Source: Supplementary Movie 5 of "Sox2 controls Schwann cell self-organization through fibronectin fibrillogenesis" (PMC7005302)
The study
The authors use RSC96, a spontaneously immortalised, non-myelinating rat Schwann cell line with almost undetectable Sox2 protein, to test how the transcription factor Sox2 and the extracellular matrix protein fibronectin affect the cells' behaviour. They compare wild-type cells, a Sox2-overexpressing clone, and that clone with fibronectin knocked out.

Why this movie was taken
It shows the wild-type cells, the comparison for matching movies of the other two lines. Cells are in knock-out serum replacement medium, which contains no fibronectin, and by the methods were seeded on laminin-coated plates. Single panel, transmitted light, 10X objective, no fluorescent marker. Coloured lines are tracks of individual cells added in analysis; each colour is one cell. The legend says one frame every 25 min for 72 h, but the file has 317 frames, more than that would give, so the timing per frame is uncertain. No clock or scale bar is visible in the first or last frame.

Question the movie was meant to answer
How do wild-type Schwann cells move and arrange themselves over time without fibronectin in the medium?

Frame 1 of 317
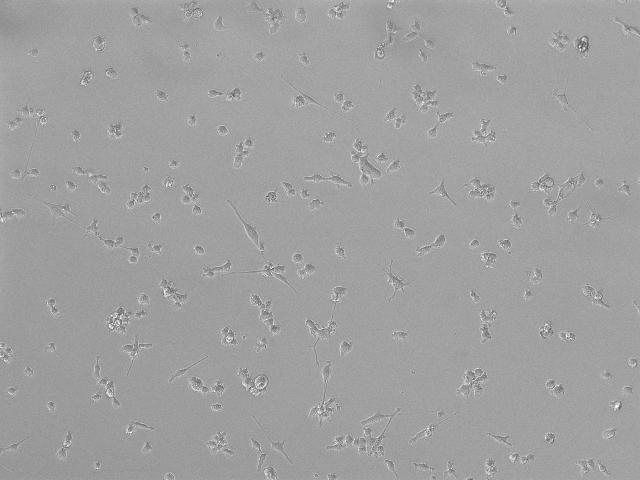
These are RSC96 Schwann cells, the glia that in a living nerve wrap axons and, after injury, revert to a migratory repair state. A Schwann cell moves by gripping matrix through integrins, pushing out actin-driven processes and pulling its body after them. Laminin, the main ligand of its own basal lamina, is typically bound through α6β1 and related integrins; fibronectin uses others, such as α5β1. In other work, Schwann cells cultured alone repel each other on contact, and after nerve injury fibroblast contact acts through ephrinB/EphB2 and Sox2 to move N-cadherin to their junctions, so that they cluster and migrate as cords (PMC11052573). This wild-type line has almost no Sox2 and its medium supplies no fibronectin, so the movie asks what the cells do on laminin with whatever matrix they make themselves.

At the start the cells are sparse and only partly spread. Many are small and rounded, alone or in clumps of a few to about a dozen. This could mean recent seeding, or poor spreading in this medium: the matching movie of the same line in maintenance medium opens with mostly spread, long-processed cells. The clumps could be incompletely dissociated cells or early cell–cell adhesion, and one frame cannot tell which. A minority already have the Schwann shape, spindle-like or three-pointed with long thin processes, some reaching neighbouring cells, so the substrate supports adhesion and polarisation. Wide bare areas leave room to migrate. No tracks are drawn yet, so motility is still unknown.

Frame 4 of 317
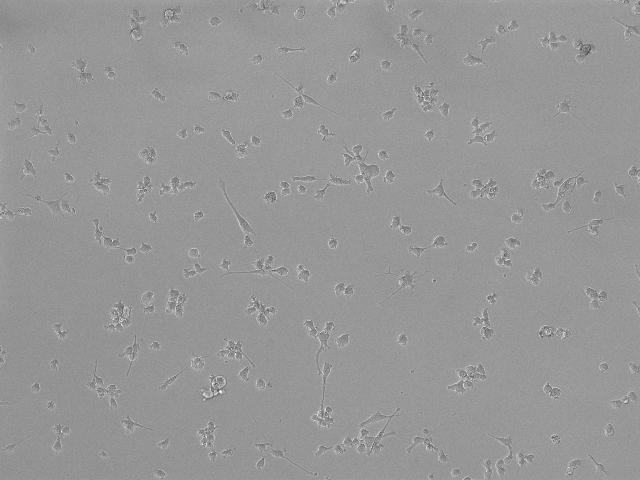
The cells are testing the laminin and each other far more than they are travelling. Over these three intervals (roughly 40–75 min, given the uncertain timing), many small rounded cells shift by only about a body length or so, and most remain poorly spread. Processes change faster: near one edge a long thin strand joining two cell groups disappears, a neighbouring cell loses its process toward a chain and broadens against another cell, and elsewhere a cell draws in its long tail to become compact with short spikes. The central spindle, in contrast, keeps its long axis. This looks like cycles of actin-driven extension and retraction, with only some adhesions maturing, though adhesion itself is not visible.

Clumps are also dynamic. Two small groups come together into a short row, and a compact cluster shifts several cell diameters while staying together. So some contacts form after seeding, not only from incomplete dissociation. Whether that cluster crawls or is loosely attached and drifting is unclear.

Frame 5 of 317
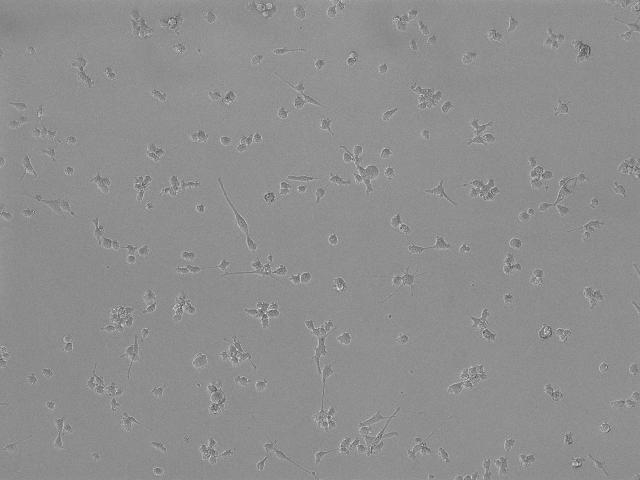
The cells are still exchanging contacts more than migrating, and some are flattening where they already touch a neighbour. Of two cells joined by a thin process, the rounder one spreads into a triangular shape while the link holds, probably as new substrate adhesions let actin push its edge outward. Nearby, an elongated cell narrows and its lower end now meets two neighbours instead of one.

Other processes are withdrawn. A spiky solitary cell loses most of its long extensions, and a spindle beside a round cell is gone, with a compact cell near its far end, probably the same cell retracted. The central spindle and the long chain below it persist, so stable and short-lived extensions coexist.

Clusters mostly stay in place but look more lobed, suggesting their cells are spreading at the rim rather than dispersing. One cell in a touching pair becomes rounder and more refractile; rounding for division, detachment or death are all possible.

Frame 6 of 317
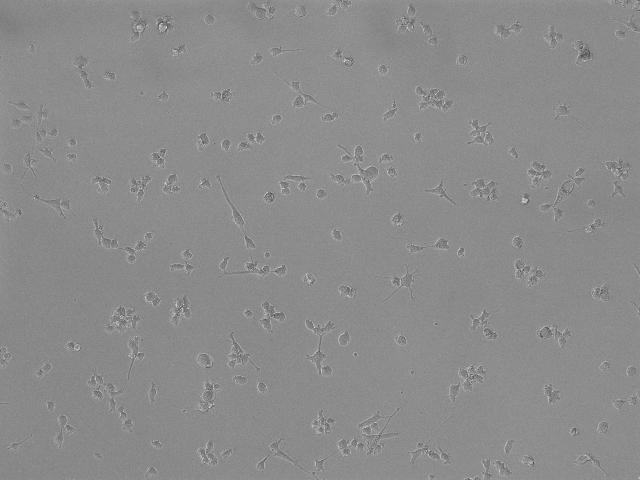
The cells are consolidating small groups while individual cells still make and drop long processes. Two neighbouring clumps of a few cells each, separate one frame ago, now touch as one looser cluster, adding to the evidence that groups form on the plate. Random movement with adhesion on contact would be enough to explain this; nothing shows attraction at a distance.

Spreading goes on inside contacts too. A spiky cell enlarges into a flat star with several long processes while its round partner stays attached, so touching a neighbour does not stop it gripping the substrate, presumably laminin. At the edge of one large cluster, an elongated cell now stands slightly apart, perhaps starting to leave, while the rest become more compact.

Links remain reversible: the long chain I called persistent has lost its thin strand to the cluster below, and the cell at its lower end is now star-shaped, probably after retracting it. The central spindle still holds its axis.

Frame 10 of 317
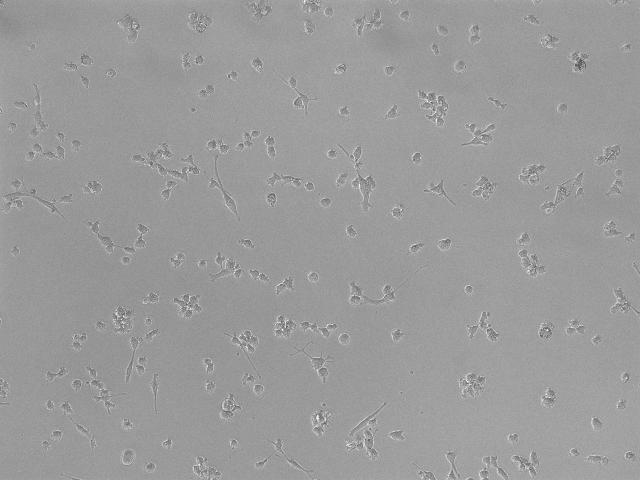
The cells keep rearranging their contacts, gathering into larger groups while a few polarise into stable spindles. Above and beside the central spindle, clumps that were separate now form one irregular string. A looser group below rounds up into a compact cluster, probably as cell–cell adhesion and cortical tension outweigh spreading on the substrate.

Contacts are also lost. The small cell at the spindle's lower end detaches and stays behind, while another cell joins its upper part. The spindle itself keeps its axis and shifts only modestly. In the chain below, the long process shortens and a pair of cells separates at one end, as expected if tension pulls the rest together.

Nearby, a short cell steadily lengthens into a thin bipolar spindle almost in place, so here polarisation precedes clear migration. The elongated cell I suggested was leaving a cluster is no longer beside it; the cluster is compact, so it probably rejoined.

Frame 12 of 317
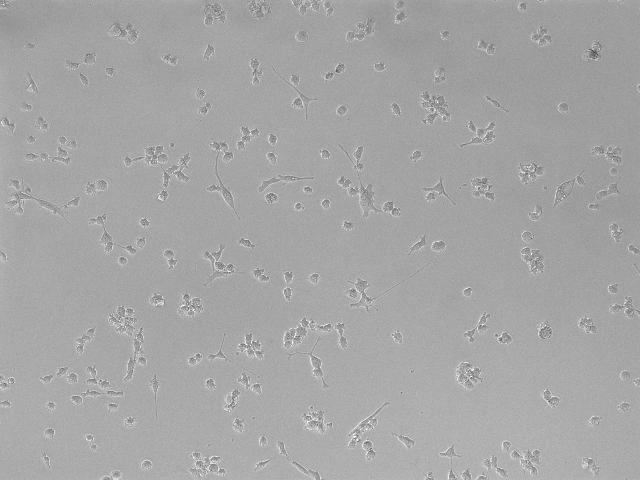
Individual cells are now doing what migration requires: anchoring at one end and moving the body. In the curved chain below centre, the right-hand body travels about two ordinary cell diameters within two intervals to join the group on the left, while its long process stays fixed at the far tip and pulls straight. That fits actomyosin contraction against a firm distal adhesion, though the tension is inferred. It also shows that a process can persist behind the body rather than being withdrawn.

Contact works both ways. A cell with long thin processes alongside a compact cluster draws in its lower tail and then stands free as a three-pointed cell, so at least one cell escapes its neighbours. Elsewhere, a spindle and a neighbouring cell line up into a chain reaching the large cluster above, and a spiky group below becomes a row of elongated cells, perhaps an early sign of end-to-end alignment.

The multi-process star narrows along the axis it shares with its partner, while the central spindle holds its place.

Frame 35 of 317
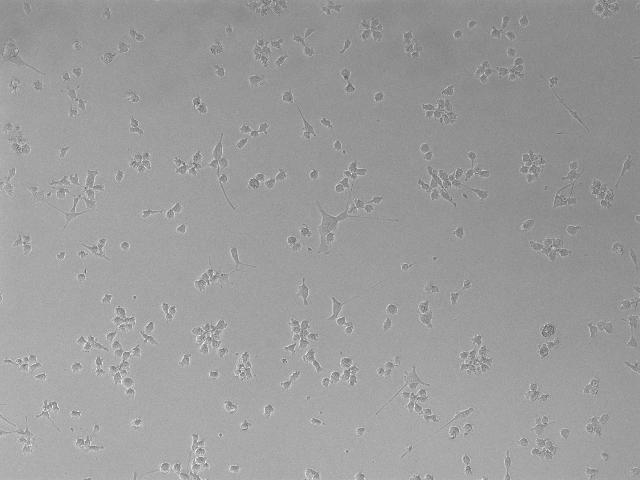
The cells form and break contacts repeatedly, so over these 23 intervals (roughly 5–10 h) groups change membership without settling into a lasting arrangement. The row of elongated cells I called a possible sign of end-to-end alignment breaks up early, and its surroundings become a loose patch of small groups, so that alignment was transient. One compact cluster beside it persists, while right of centre a cluster and neighbouring cells join into a larger, looser group with elongated cells at its rim. Weak, reversible adhesion competing with each cell's own traction would explain both outcomes.

Polarity is also reversible. A solitary spindle shortens, re-extends and then loses its long form, and the curved chain's long anchored process is gone. The large central cell spreads into a broad star, then replaces its processes as its body shifts, evidence of strong but renewable substrate grip.

Most cells remain compact. One granular round cell stays put throughout, too long for ordinary mitosis, so it is probably dying or arrested.

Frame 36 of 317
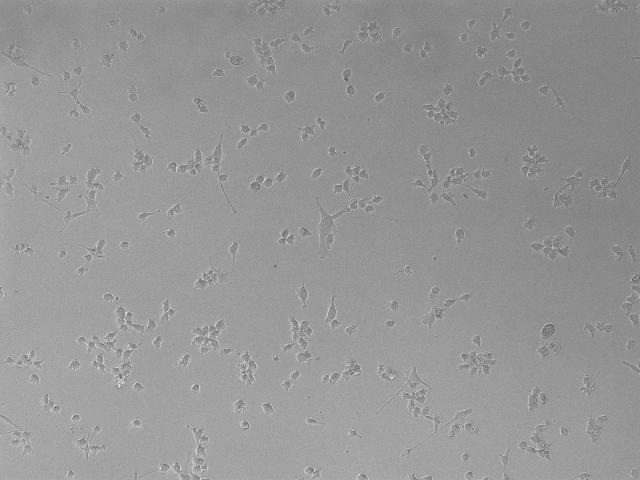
The cells are remodelling long processes faster than they move their bodies: within one interval (roughly 14–25 min) several processes are lost while others form. The cell below the large central star drops its long oblique process and becomes an upright spindle, and the cell beside a lower-left cluster exchanges a bent, side-reaching foot for a single straight process. Letting go of one arm probably allows actomyosin tension to realign the cell along its remaining adhesions.

Growth is just as quick. In a compact trio near the upper left, one cell becomes three-pointed with long thin arms yet stays joined to its two partners, so contact again does not prevent spreading.

Group membership keeps shifting. The loose patch at left opens into smaller subgroups, while the four-cell clump beside the central spindle stretches into a row toward it. Right of centre, two round cells are replaced by a short chain reaching the larger group. The spindle itself holds its axis, so its distal adhesions appear unusually durable.

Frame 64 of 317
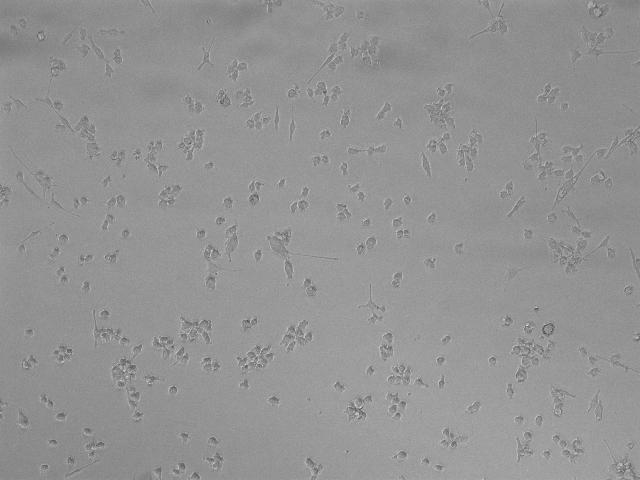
The cells now show directional migration, while groups of cells still condense beside them. Over these 28 intervals (roughly 6–12 h) the central spindle leaves its row of neighbours and moves down along its long process by several cell diameters. It then trails a thin tail back the way it came, and finally shortens. Its durable process was therefore probably a leading one, and my picture of a cell holding its place applies only to the earlier frames.

The large central star repolarises through about a right angle: it replaces its upward process with a sideways one, then its body moves left while the tip of that process stays put. The process later shortens from its tip, as expected when the rear adhesion releases after the front has advanced.

The loose patch at left draws together early into a compact cluster that persists. A smaller cluster moves away from it as a unit and stops beside another without visibly fusing. Cohesion therefore outweighs individual traction here without Sox2 overexpression, although neighbouring cells remain scattered. The granular round cell has not moved, which still favours death or arrest.

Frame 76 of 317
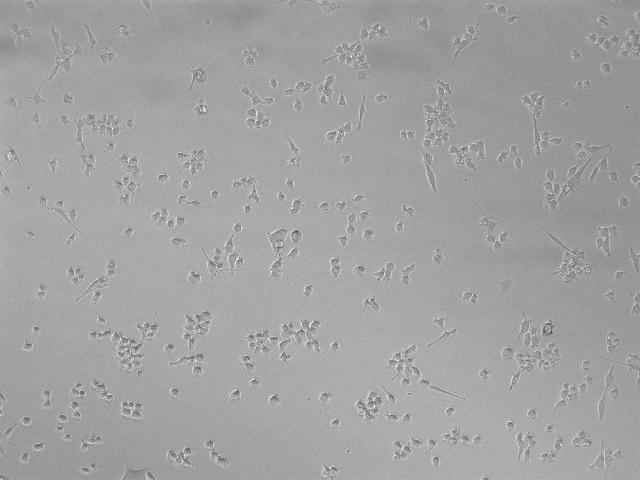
The cells are building larger groups by compaction and bridging, while individual spindles remain able to leave. Over these 12 intervals (roughly 3–5 h), the loose lower-right cluster draws its cells into a tight ball within about six frames. Two spindles are left radiating from its edge: one stays attached, while the other separates and reorganises with a neighbour. Cell–cell adhesion and cortical tension probably pull the core together while rim cells keep gripping the substrate.

Above it, a cell with a long upward process thickens into a spindle whose upper end reaches the next cluster, linking two groups. Further left, a cluster and the group beneath it meet to form a column, with a spindle at its lower end. Not all joining is secure: two clusters below centre touch, part and touch again.

The central star soon loses its long trailing process, supporting rear release, but then flattens broadly instead of migrating on. The granular round cell remains in place.

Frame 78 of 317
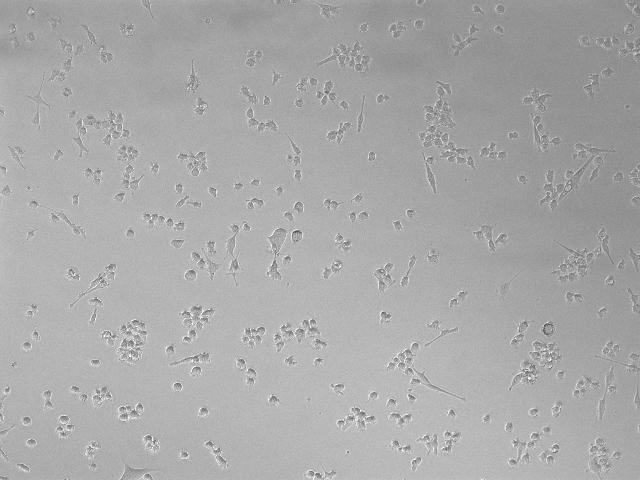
The cells are compacting clusters by pulling in peripheral strings, while elongated cells act as bridges between groups. In the lower-left cluster, a side arm of several cells and a clump at the upper edge first draw closer. Then, within one interval (roughly 14–25 min), most of them become part of a compact oval mass, leaving a small group detached beside it. Contraction through cell–cell junctions probably gathers the connected cells, and the remnant suggests that weaker junctions break under the load.

Right of centre, the column of cells meets the neighbouring group at its base by the first interval and the two stay joined, while the spindle at its lower end persists. Below, a separate spindle joins the nearby cluster through its near end while its far tip stays put, fitting a bridge held by a durable distal adhesion.

Single cells still repolarise quickly: near the upper left, a star with a downward process becomes a spindle with a long upward one. The broad central star narrows towards the cells beneath it, so its flattening was brief.

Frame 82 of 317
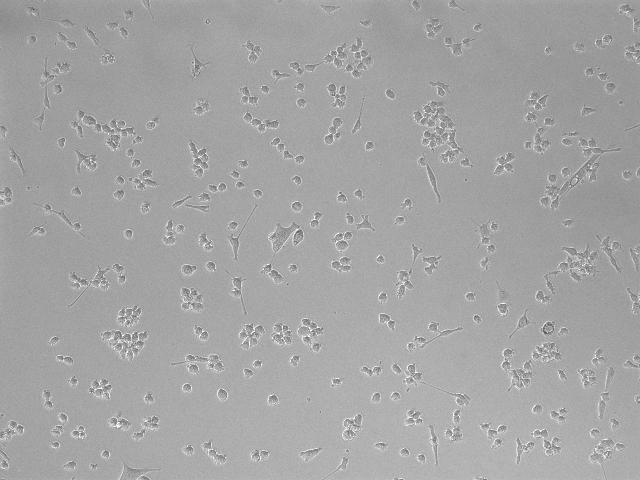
The clusters are splitting as well as compacting, so cohesion here is strong only over short distances. The newly compacted oval cluster at lower left opens into a curved mass, then divides within one interval into two groups that stay side by side. Below centre, loose groups first link into a chain, then the chain breaks into three tight balls. Probably each patch contracts around its own centre and the weakest junctions between patches fail.

Two spindles left of the star stay linked at first, then part. The upper one sends a long process away from the contact and the lower body moves down, leading with another. This resembles contact inhibition of locomotion, although simple tension could also break the link.

The spindle I called a bridge at lower right instead moves its body to its far tip, trailing a thin process back toward the cluster. The central star flattens again, and the round cell beside it becomes pointed, so that cell's rounding was reversible.

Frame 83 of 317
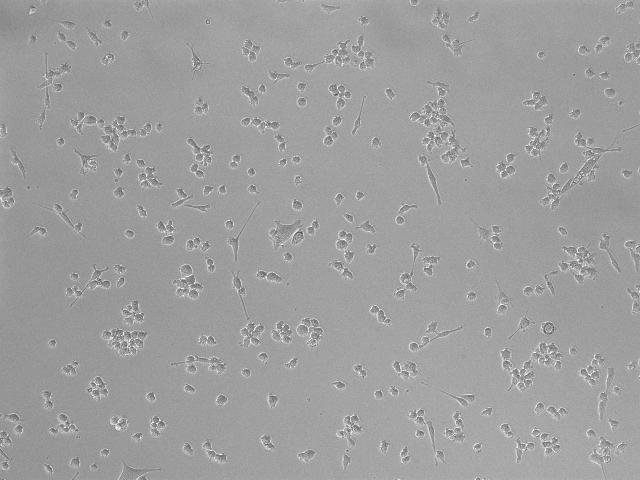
The cells are exchanging members between neighbouring clusters and letting go of long links, so groups stay compact without being closed. At right, loose cells between two small groups gather into the lower one. A cell at its flank apparently crosses to the nearby four-cell cluster, with a fine process still pointing back. One interval leaves its identity uncertain, but crawling with a late-releasing rear adhesion would explain this.

The spindle that had moved away from its lower-right cluster has a much fainter tail, while the cluster it left becomes more compact, supporting rear release. The lower spindle of the pair left of the star keeps moving away from its former partner, and its leading process now meets one of the three tight balls below. All three balls remain separate.

The star loses its link to the cells beneath and broadens again. Near the right edge, a fine process now spans the gap to the large vacuolated elongated cell, so bridges form as others fail.

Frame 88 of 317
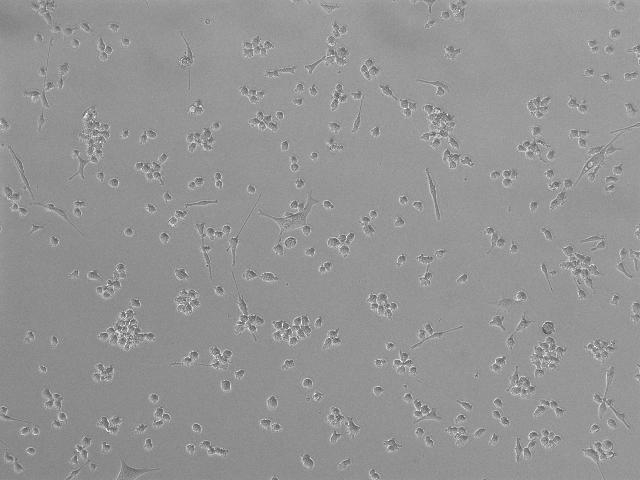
Cohesion is winning back ground lost when the clusters split. The two adjacent lower-left groups rejoin within one interval and stay together, and two of the three tight balls below centre merge, leaving a small group beside them. The earlier splitting was therefore reversible, as expected if weak junctions re-form whenever motile cells touch again.

Elongated cells remain more independent. The spindle at the foot of the right-hand column separates in the first interval, then lengthens and later loses a small cell from its flank, so its polarity does not depend on cluster contact. The lower spindle left of the star brings its body down to the remaining ball, trailing a long process, probably by pulling against its front adhesion. The vacuolated cell's lower link is lost and then restored, showing that bridges can be rebuilt.

The star, broad through most of the interval, now has long arms in several directions, probably competing protrusions without a dominant front. The granular round cell still has not moved.

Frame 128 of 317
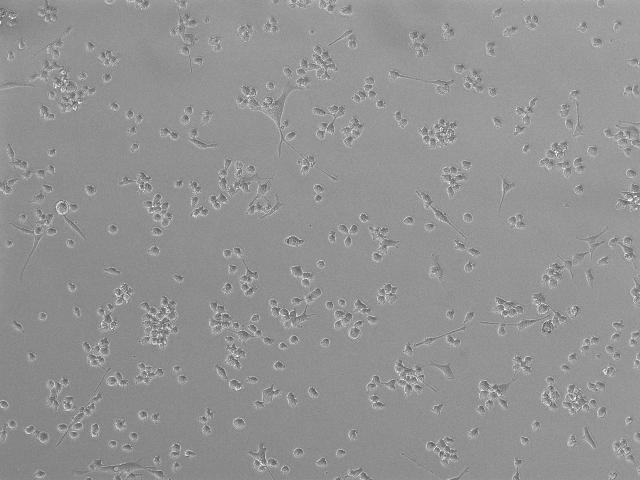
The largest cell now migrates with sustained direction, while the clusters keep trading members. Over these 40 intervals (roughly 9–17 h) the central star resolves its competing arms early. It narrows along one axis, then travels upward by roughly ten ordinary cell diameters, about two of its own lengths, alternating between broad and slender forms, and by the end touches a cluster while trailing a long process. One front probably came to dominate, and it moved without help from a group.

The rejoined lower-left cluster widens and splits, and its parts then mix with neighbouring groups in a loose column before one dense mass re-forms, with smaller groups left beside it. Reversible junctions would allow this; the mass is probably a new mixture, although its cells cannot be traced individually.

Below it, a spindle emerges from a small group and becomes part of a long, thin chain, a local end-to-end alignment. The spindle right of centre barely travels but tilts and extends toward a small group. The granular round cell has still not moved.

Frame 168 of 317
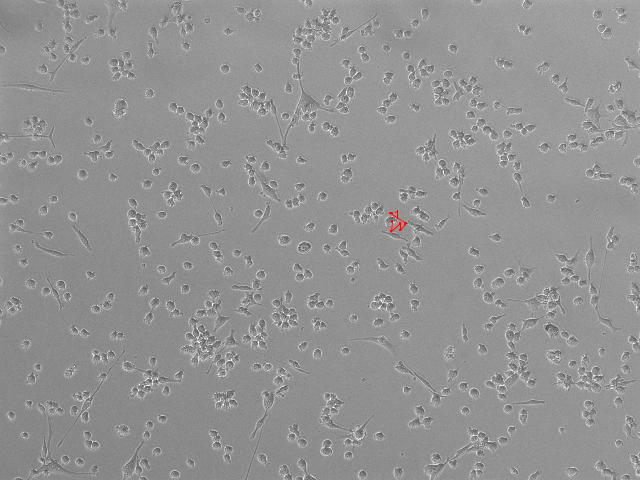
Polarised cells now separate into those that travel and those that only change length. Over these 40 intervals (roughly 9–17 h), a small solitary spindle at left, apparently the same cell throughout, holds its place for about the first dozen intervals, then moves about two of its own lengths and lengthens as it goes, while the neighbouring longer spindle keeps its axis and barely shifts. In the thin chain below, a cell body shuttles up and then back along its axis, probably as its two ends alternate in gripping and pulling. The central star stops against the cluster above, then backs off slightly and bridges groups, so its directed run was temporary.

The dense lower-left cluster compacts, stretches toward its neighbours, joins them and tightens again nearer the centre. Spread cells at its rim may supply traction.

The first drawn track doubles back within a few cell diameters: frequent turning, little net displacement. The plate now holds nearly twice as many countable cell bodies as at the start, consistent with proliferation, although no division is clearly resolved.

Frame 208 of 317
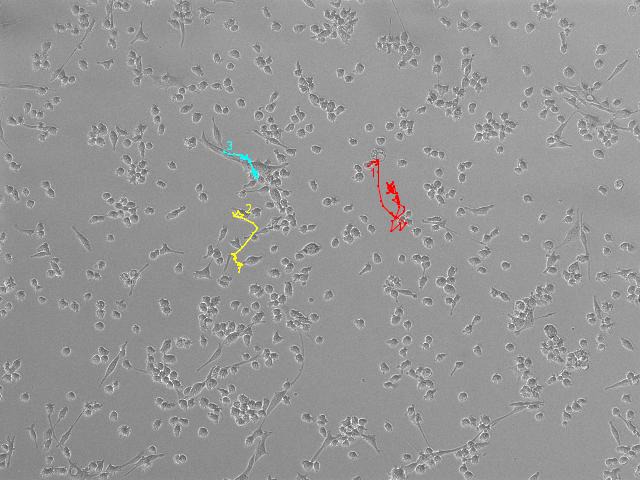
The cells move in bursts: they hold position with small reversals, then relocate quickly. All three tracked cells do this. Cell 3 hovers, then advances along the broad, multi-process cell beside it. Cells 1 and 2 jitter for hours, then each crosses several cell diameters within about six frames (roughly 1.5–2.5 h) and stops again. This fits slow adhesion turnover followed by release. Both leap in the same window, but spread cells between them stay put, so the field itself did not shift. Cell 1 is a distinct compact cell through most of its run, which is therefore probably real; cell 2 passes the edge of a cluster, where a tracking swap is possible.

The dense lower-left cluster stays massed at first, then loosens into smaller groups and a curved string containing elongated cells, so its compaction was again reversible. Above it, several spindles briefly lie side by side in a parallel bundle, then disperse, so alignment happens but is not stabilised.

The granular round cell I judged dying or arrested stays in place and alternates between round and oval. A second granular cell, solitary and nearer the tracked cells, draws out tapered ends and stays lemon-shaped without travelling, so it is probably alive and weakly spread.

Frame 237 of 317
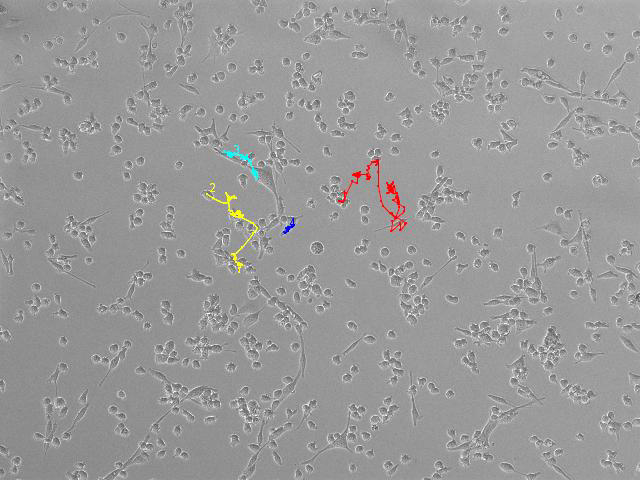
The cells keep moving in bursts, but now at different times. Over these 29 intervals (roughly 7–12 h), cell 1 steps sideways early while cell 2 hovers, then cell 2 advances while cell 1 pauses. Late in the interval both move again, cell 1 to a small cluster. This staggering favours individual crawling and makes shared drift less likely. Cell 3 and newly tracked cell 4 only jitter locally.

The central star extends a long process toward cell 4 and keeps it, while its body barely advances, so protrusion again comes before any body movement.

At left, cells bridge a cluster and a spindle, then the bridge fails and the spindle end gathers into a spiky group, probably under opposing pulls. Elsewhere alignment lasts: the curved chain below centre persists throughout and more cells line up above it, so end-to-end contacts can be durable.

The second granular cell draws in its tapered ends early and stays round, so its spreading was reversible. The first has still not moved and now touches a cluster; its condition remains uncertain.

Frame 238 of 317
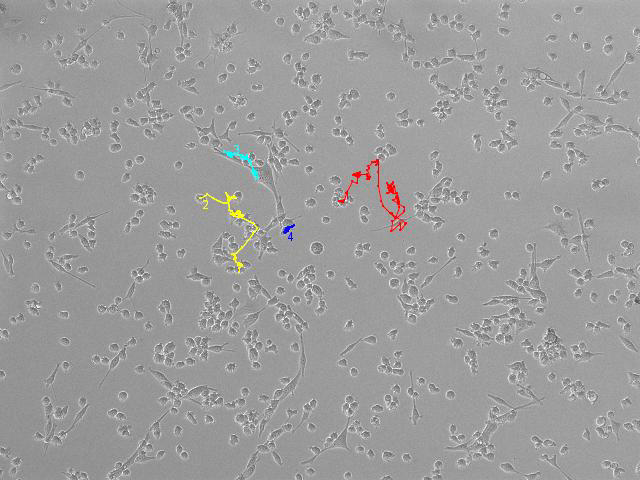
Cells are reshaping within their contacts more than they are travelling, over a single interval (roughly 14–25 min). At lower left, a cell with a round partner narrows into an upright spindle while keeping a thin tail toward the cells below. The partner now sits slightly apart, which fits traction along one axis pulling against a weak junction.

Neighbouring groups go opposite ways. A compact cluster around a spindle opens out and shows more elongated cells, while a loose group below it tightens into a spiky clump and leaves a pair beside it. Local balance between cortical tension and substrate grip probably decides the outcome. Further down, a rounded cell at the end of a long process becomes wedge-shaped as the thin stretch shortens, probably by spreading into it.

Cell 2 steps about one body width onward while cell 1 barely moves, again favouring individual crawling. The central star keeps its process toward cell 4, which still only jitters.

